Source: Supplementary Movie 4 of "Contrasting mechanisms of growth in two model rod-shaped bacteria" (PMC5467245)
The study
The authors use total internal reflection fluorescence microscopy (TIRFM) and single-particle tracking to follow actin-like MreB proteins, taken as a proxy for sidewall synthesis, in the rod-shaped bacteria Bacillus subtilis and Escherichia coli growing in different media.

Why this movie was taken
It adds two further growth media for B. subtilis. Exponentially growing cells express Mbl-GFP (Mbl is one of three B. subtilis MreB proteins) from its native locus as the only copy of the gene. Left panel: cell in CH, a rich medium; right panel: cell in M9SE, a poor medium. Cells lie on agarose pads at 37 °C. Greyscale brightness is Mbl-GFP fluorescence; TIRFM lights roughly the bottom third of the cell, nearest the coverslip. Exposure 100 ms, one frame per second for about 2 min; the printed clock reads min:s. The last frame is stated to be a maximum intensity projection of the movie, not a time point. No scale bar is visible; camera pixels were 64 nm, but it is unsure whether the file keeps this size.

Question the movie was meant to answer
How is Mbl-GFP arranged at the cell surface, and how does it behave over time, in each of the two media?

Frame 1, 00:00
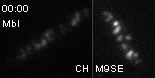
Mbl, like its relatives MreB and MreBH, polymerises from ATP-bound subunits into short filaments on the inner face of the *B. subtilis* membrane. From other work, these filaments associate with the elongation machinery (MreC/MreD, RodA, penicillin-binding proteins) that inserts new peptidoglycan into the sidewall. They travel around the circumference, driven by wall synthesis itself rather than by treadmilling, and curvature sensing helps align them across the rod. A patch crossing the cell therefore serves as a proxy for a working synthesis site. The experiment asks whether growth medium changes the arrangement or motion of these sites. Because all Mbl here is tagged, the signal reports the whole Mbl pool near the coverslip-facing membrane.

At the start, Mbl is assembled into separate patches along the sidewall in both media, with dim stretches between them. In M9SE it forms compact foci, and the larger ones stretch roughly across the cell's long axis, as circumferential filaments would. In CH the rod, or chain of rods, is longer, and its patches look fainter and more diffuse, some lying oblique to the axis. Brightness cannot be compared safely between panels, since display scaling or focus may differ, and blur hides true filament lengths. One frame cannot show which patches are moving.

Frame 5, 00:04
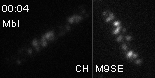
Mbl filaments in CH are already moving across the rod, as expected if synthesis complexes pull them around the circumference. Near one end of the chain, an oblique patch comes parallel to the long axis by 00:03 and then tilts the opposite way by 00:04, because its two ends shift toward opposite sides of the cell. This is probably two unresolved neighbouring filaments or clusters travelling in opposite directions, rather than one filament turning. In the mid-cell cluster, a patch likewise shifts toward one edge while its neighbour stays nearly in place. Drift of the whole cell could not produce such opposed shifts, although filaments entering or leaving the illuminated membrane could contribute.

In M9SE, the main Mbl foci keep their positions, with only small brightness changes and a stronger focus near one end. These sites may be moving slowly or paused, perhaps reflecting slower wall synthesis in poor medium, but four seconds in one cell cannot distinguish these possibilities.

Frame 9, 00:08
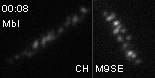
Mbl patches in CH keep crossing the cell independently, and some enter the lit membrane, as expected for wall-synthesis sites circling the rod. At one end of the chain, a patch gains brightness at the cell's edge and then moves slightly inward, probably a filament travelling round from the unlit side, though assembly in place remains possible. The nearby oblique patch resolves into two, supporting the earlier guess that it held more than one filament. Near the opposite chain end, a small patch travels from one side of the lit strip to the other in these four seconds, about 60 nm/s if the file keeps the camera's 64 nm scale. Another patch less than a micrometre farther along moves the opposite way at about half that speed. Neither cell rolling nor drift can explain such opposed travel. In the mid-cell cluster, one patch instead brightens and becomes more compact near its flank with little sideways shift.

In M9SE, the main Mbl foci again hold their places. A faint patch on one flank strengthens, and a pair near one end becomes harder to resolve as its smaller member edges inward, so the sites are not wholly static. This extends the slow-or-paused reading to eight seconds, but still in a single cell.

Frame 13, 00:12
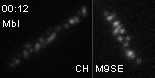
Mbl filaments in CH continue to circle the rod independently, redrawing much of the cell's pattern within four seconds. In the mid-cell cluster, the compact patch advances toward one flank while the adjacent patch travels toward the opposite flank and dims, which probably means it is leaving the lit membrane, although disassembly would look similar. The broad patch beyond them narrows into a streak nearly parallel to the cell axis. Given the sideways motion around it, this is probably several short circumferential filaments lying side by side, blurred together, rather than one lengthwise filament. Farther along the rod, a faint patch emerges at the flank, as expected if a filament is arriving from the unlit side.

In M9SE, the array of foci remains recognisable, but some Mbl foci are now seen to creep across the cell in opposite directions. One flank focus gains signal and edges slightly inward, while a faint mid-cell focus nearby shifts the other way. The elongated pair near one end becomes more compact because its smaller member keeps sliding inward beside the larger one. Each step is well under a tenth of a micrometre in four seconds, so these are probably filaments moving slowly around the rod, though subunit exchange could contribute.

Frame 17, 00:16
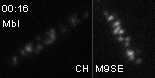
Mbl in CH keeps turning over at the surface, with sites entering and leaving the lit membrane as synthesis complexes carry them around the rod. In the mid-cell cluster, the lengthwise streak opens into a bent shape, with one arm reaching across the cell and the other staying along one flank. This supports the earlier reading of several blurred circumferential filaments rather than one long one. Beside it, the compact patch continues toward its flank and dims while its neighbour fades near the opposite flank, probably as both pass out of the lit membrane. Farther along, a flank patch moves inward and brightens, the reverse sequence. At one chain end, two patches fade together over four seconds. That end lifting slightly from the coverslip could explain this as well as departure or disassembly.

In M9SE, the same Mbl foci are recognisable, but they continue to creep both ways across the cell. One flank focus closes on its neighbour near mid-width, a faint mid-cell focus continues the opposite way, and the small focus beside the largest one moves on past it, which makes that pair look longer. These steps are again only tens of nanometres, so the M9SE array looks steady beside the redrawn CH pattern even though its filaments are moving.

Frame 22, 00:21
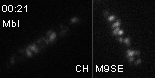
Mbl in CH is redistributing within a few seconds, consistent with synthesis sites moving independently around the rod. In the mid-cell bend, the arm along one flank fades gradually while the arm reaching across the cell gathers into a compact patch. Such piecemeal loss again fits several unresolved filaments rather than one long one. Farther along, a compact patch broadens and then separates into two adjoining patches, probably because filaments that overlapped are moving apart, although a newly arrived filament could also contribute. A neighbouring flank patch disappears within about two seconds, by leaving the lit membrane or disassembling. Near one chain end, Mbl condenses into a focus that then stays nearly in place, so not every site in CH is moving across the cell.

In M9SE, the foci keep their spacing along the rod while several move on across it. A mid-cell focus and its neighbour each edge from one flank toward mid-width, a faint one between them and the cell end edges the other way, and the small focus beside the largest nears the far flank. An elongated mid-cell focus becomes compact, and a new faint flank patch strengthens beside the largest focus. Slow filament arrival or local assembly could explain this gain; the opposed creep fits slow circumferential motion and cannot be whole-cell drift.

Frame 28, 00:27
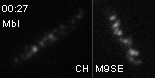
Mbl sites in CH keep turning over while the rod-spanning pattern persists, as expected if synthesis complexes continually enter and leave the lit membrane. In the mid-cell cluster, two adjoining patches give way within about two seconds to one compact focus that then holds its place, probably because one filament approached the other or departed. The broad patch farther along dims gradually, and a row of faint patches emerges between it and that focus. Successive gains and losses like these again suggest separate short filaments arriving, though local assembly could contribute. The chain-end focus I took as nearly stationary fades within about three seconds, so it is weak evidence for a paused site; fainter patches then appear nearer the tip.

In M9SE, Mbl keeps its spacing along the rod but changes across it: the largest focus shifts toward its flank neighbour, by a little over 0.1 µm in six seconds, until they form one transverse band, while a mid-cell focus edges the opposite way. Whole-cell drift cannot explain this, so slow circumferential motion, at roughly 15–20 nm/s here if the camera scale holds, is the simplest reading.

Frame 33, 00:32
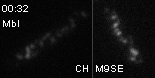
Mbl sites in CH keep moving independently across the rod, and the arrangement is again largely redrawn within five seconds. The brightest focus slides toward one flank and fades gradually, consistent with a filament leaving the lit membrane, though disassembly could contribute. Beside it, faint patches gain signal and join into a band running mostly across the cell. Because this band builds from separate patches, it is probably several short filaments brought close together rather than one long hoop. Farther along the rod, another focus spreads over about four seconds and separates into two weaker patches toward opposite flanks, as expected if overlapping filaments travel in opposite directions. Another crosswise patch emerges near the far end.

In M9SE, the same main sites persist. The transverse band contracts into one compact focus, the elongated mid-cell focus loses its flank portion, and a faint patch appears near one tip. These gradual changes fit slow movement or subunit loss and gain, with far less rearrangement than in this CH cell.

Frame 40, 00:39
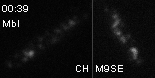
Mbl sites in CH continue to move and regroup independently, as expected for many short filaments circling the rod with their synthesis complexes. The crosswise band condenses over about four seconds into one bright focus that then stays near mid-width; such quick collapse fits several filaments overlapping better than one long hoop. The patch beside it sharpens, then slides toward one flank and dims, probably leaving the lit membrane. Along the middle of the rod, the flank streak breaks up into faint patches on opposite sides, while the crosswise patch farther along compacts into a persisting focus. Signal is lost at one chain tip and a weak patch appears at the other.

In M9SE, the smaller focus beside the largest moves steadily inward by about 0.15 µm over seven seconds and merges with it, while the largest itself edges toward the opposite flank. The whole M9SE cell also creeps slightly that way, but by much less than the small focus travels, so this is mainly movement of Mbl over the surface, at roughly 20 nm/s. It strengthens the case for slow circumferential motion, though subunit exchange could contribute. Two other foci also become bridged, without the broad redrawing seen in CH.

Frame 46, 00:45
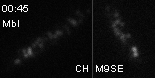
Mbl sites in CH keep crossing the rod independently, and this interval shows clear approaches from opposite flanks. Midway along the rod, a flank patch moves steadily inward over six seconds while its partner shifts slightly toward it, and they join into a band. Nearer the brightest cluster, another pair converges into a faint crosswise patch. Such meetings, like the separations seen earlier, fit short filaments travelling in both directions around the circumference. The bright focus opens into two side-by-side, roughly crosswise bars, supporting the view that it held several unresolved filaments. Near one chain end, a patch appears at the flank, moves inward and brightens, probably entering from the unlit side, as the outermost patch fades.

In M9SE, the largest focus, a merger of two, straightens and resolves into two adjoining lobes near one flank, so more than one filament or cluster lies there. The mid-cell foci weaken into a more continuous array, with an arm emerging toward one flank and another strengthening. Filaments arriving from the unlit side or subunit exchange could explain the arms, and bleaching probably adds to the dimming. Mbl there is still rearranging more slowly than in CH.

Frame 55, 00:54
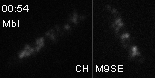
Mbl sites in CH keep converging and parting as separate filaments. The two bars in the brightest cluster merge within about three seconds, then spread into a dimmer band running obliquely along the rod. Its neighbour condenses from a faint crosswise patch into a focus, then lengthens again. At mid-rod, the band formed by approaching patches narrows into a lengthwise streak by 00:50, but a weak crosswise patch lies there by 00:54. Filaments meeting and then passing toward opposite flanks would explain this sequence, though new arrivals could contribute. Farther along, a faint patch gathers into a focus over several seconds, while the outermost patch at the other end spreads and fades.

In M9SE, an Mbl patch at the mid-cell flank moves inward by about 0.1 µm over nine seconds and brightens, as expected of a filament travelling in from the unlit side. As it does so, the continuous array resolves back into two foci, because the link along the opposite flank fades. The brightening argues against bleaching alone, and the cell outline creeps the other way, so drift cannot explain the inward step. The largest focus persists, and Mbl keeps its overall spacing better than in CH.

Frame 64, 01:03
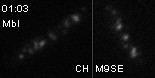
Mbl filaments in CH keep separating and regrouping, as expected if short filaments travel independently around the rod. The oblique band near one chain end breaks up over about nine seconds into a compact focus toward the tip and faint patches on both flanks, so it did hold several filaments. Its neighbour first draws out along the rod, then resolves into two side-by-side, roughly crosswise patches by 01:03. Toward the other end, a small focus widens across the cell and splits into two weaker patches nearer opposite flanks, which fits overlapping filaments moving apart. Beyond it, a diffuse patch gathers into a brighter focus, through convergence or local assembly, so bleaching alone cannot explain the changing pattern.

In M9SE, Mbl keeps three main sites along the rod, but all three slide the same way, from one flank toward mid-width, by about 0.1 µm in nine seconds. The transverse mid-cell focus contracts and brightens, a diffuse neighbour condenses, and the largest focus loses its flank arm while a faint patch persists beside it. The cell outline barely shifts, so filaments moving slowly around the rod fit best, although a slight roll of the cell could also give a shared direction.

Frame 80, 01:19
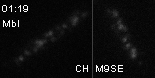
Mbl filaments in CH complete a meeting and parting in one place, as expected if short filaments circle the rod in opposite directions. At mid-rod, a faint crosswise patch condenses by 01:06 into a focus that holds for about five seconds, then broadens and separates into a brighter patch toward one flank and a weaker one toward the other. The two adjoining bars spread into a diffuse arc, then regather into one oblique patch. Near one chain end, a patch appears at the flank and merges with the existing focus, which brightens by 01:16 before weakening, so filament arrival explains this better than a steady site.

In M9SE, Mbl shifts more gradually: a faint patch beside the largest focus moves inward and strengthens over about ten seconds, while its neighbour dims and edges the opposite way. This supports slow circumferential motion, though subunit exchange could contribute. The brief whole-cell dimming at 01:11 is probably a focus change. The largest focus persists.

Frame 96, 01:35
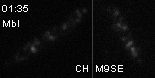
Mbl sites in CH keep regrouping within seconds, but this interval shows that a site can also build up while holding its position. At mid-rod, two patches near opposite flanks become bridged by 01:22. Mbl then concentrates into a compact focus off-centre by 01:27, which lasts at least five seconds before a crosswise band forms there by 01:35. Nearer one chain end, the brightest oblique patch disperses while a faint flank neighbour brightens over about ten seconds with little sideways movement. Short filaments gathering there, or local subunit addition, could explain this; bleaching cannot. Toward the other end, a broad patch thins into a lengthwise streak that breaks into separate patches, again better explained by several filaments than by one.

In M9SE, Mbl keeps the same main sites while redistributing gradually. One mid-cell focus fades as its neighbour brightens and lengthens across the cell, and the diffuse cluster farther along resolves into two side-by-side foci. Slow circumferential separation fits, though subunit exchange remains possible.

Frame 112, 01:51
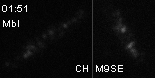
Mbl filaments in CH now give some of the clearest sideways travel so far, as expected for synthesis complexes carried around the circumference. The bright focus nearer one chain end slides from mid-width toward one flank over about nine seconds, at roughly 20 nm/s if the camera scale holds, with little lengthwise shift. It then widens across the rod and fades, probably as unresolved filaments part or leave the lit membrane, while a new patch builds nearer the tip. Toward the other end, a faint flank patch appears by 01:43 and moves steadily across in the same direction, at about 30 nm/s, brightening as it goes, so bleaching cannot explain its course. Closer to that tip, another patch crosses the opposite way between 01:37 and 01:42, at about 50 nm/s, so direction is not shared along the rod. The mid-rod crosswise band instead gathers into a focus by 01:46 and largely disperses by 01:51.

In M9SE, Mbl keeps its two main groups. In one, two neighbouring foci give way to a single brighter one; in the other, one focus persists as a crosswise bar while its neighbour dims. Slow filament movement, subunit exchange or partial bleaching could contribute, and Mbl again rearranges less than in CH.

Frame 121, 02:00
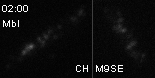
Mbl filaments in CH are still gathering and dispersing within seconds after two minutes, so the synthesis sites have not settled into a fixed pattern. Near one chain end, a diffuse pair of patches draws together from about 01:54 and brightens into a streak along the rod by 02:00, while sliding across from one side of the lit strip toward the other at roughly 20 nm/s. Mbl must have been added there, by filaments arriving or by local assembly, because bleaching could only dim it and the rest of the rod does not brighten with it. As before, side-by-side circumferential filaments explain such a streak better than one lengthwise filament. At mid-rod, two foci stay on one flank for several seconds, then a weak arm appears across the cell beside them, probably a filament arriving. Farther along, a compact focus spreads and fades by about 01:56, and two patches emerge nearer the tip by 02:00.

In M9SE, Mbl keeps a crosswise bar nearly in place for the whole nine seconds, the orientation expected of a circumferential filament or bundle. The brightest focus dims and broadens, its group persists, and a faint patch appears near one tip. Slow movement, subunit exchange or bleaching could contribute.

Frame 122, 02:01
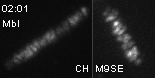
The projection shows that Mbl filaments visited nearly the whole lit strip of sidewall in two minutes and left mainly crosswise bands. This frame keeps each point's brightest moment, so its sudden brightening is not a cell response, and it records neither path, speed nor dwell time. In CH, separate patches add up to a nearly continuous rod of close-set transverse bands, including where the lengthwise streak lay at 02:00. That supports several side-by-side circumferential filaments, whose movement would spread new wall material along the rod. Coverage thins at one chain end and in narrow gaps, perhaps at cell boundaries.

In M9SE, Mbl also leaves crosswise bars, but bright foci stand out from weaker stretches. The two brightest spots are simply the largest foci of the first seconds, recorded before bleaching: signal near the membrane falls to about a third in M9SE and about half in CH. The M9SE cell also creeps sideways by roughly 0.3 µm during the movie, so its late, dim filaments add little to the projection and do not line up with it. The uneven pattern is therefore no evidence for slower or more local activity; that reading rests on the time series. Both media share the circumferential arrangement.

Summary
Mbl forms short filaments under the membrane. From other work, these move around the rod with the machinery that builds the sidewall, powered by wall synthesis. At 00:00, Mbl forms separate patches in both media. In CH, patches cross the rod independently from the first seconds: neighbours move in opposite directions (00:04–00:12), meet (00:39–00:45), part (01:03–01:19), and make clear sideways runs both ways (01:35–01:51). A full crossing of the lit strip takes about 6–16 s. Others appear or fade by entering or leaving the lit membrane, or by assembling or disassembling.

In M9SE, neighbouring frames look almost still, but Mbl is mobile. Over tens of seconds, most foci trace slow, straight courses across the cell, some in opposite directions at once (00:08–00:27), and flank-to-flank runs take about 25–50 s. The cell itself creeps sideways by about 0.3 µm, which opposed motion rules out as the cause. Bleaching removes about two thirds of the M9SE signal and half of the CH signal. The projection (02:01) combines the visits into transverse bands in both media.

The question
In both media, Mbl forms discrete patches that move mainly across the long axis, not a continuous helix or fixed rings. Single frames (00:00, 00:39) show the patches, the CH series at 00:04–00:12 and 01:35–01:51 and the M9SE series at 00:08–00:39 and 01:03–01:19 show motion, and the projection shows the bands. This is answered clearly for both.

The movie also shows slower motion in M9SE. Clear CH runs go at about 30–60 nm/s and M9SE runs at about 8–20 nm/s, if the file keeps the camera's 64 nm scale; the ratio does not depend on it. The pattern loses half its similarity to itself in about 4 s in CH and about 12 s in M9SE. Companion movies of Mbl in LB and S, and of MreB in the same two media as here, show the same order. It also agrees with the reported link between MreB patch speed and growth rate in *B. subtilis* (PMC6355991). With one field per medium, the size of the difference and any change in density need tracking across many cells.

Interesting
Neighbouring CH patches travel in opposite directions and appear to meet and pass (01:06–01:19); M9SE foci also move both ways. Movement in both directions, independent of neighbours, is known for these complexes (PMC7468405, PMC5854468). I am sure of the opposed motion, less of the passing. Two-colour sparse labelling with TIRF-SIM could follow individual filaments through encounters.

The largest M9SE focus moves toward one flank (00:21–00:39), then back toward mid-width (00:54–01:19). It could be a filament reversing, as about 5% of MreB filaments did in another study (PMC7468405), or two filaments crossing, since it shows two lobes at 00:45. Similarly, some CH patches brighten with little sideways travel (01:22–01:35) and could be nucleating, paused or unresolved arrivals. Confidence is low. Single-molecule imaging of Mbl with RodA or MreC, plus photobleaching of the site, would separate these.

The CH projection has a narrow gap and a dimmer stretch beside it. The gap could be a division site or cell boundary, and the stretch a less active chain member, but local lift from the coverslip would look similar; confidence is low to moderate. A membrane dye, an FtsZ marker and a pulse of fluorescent D-amino acid would test this.

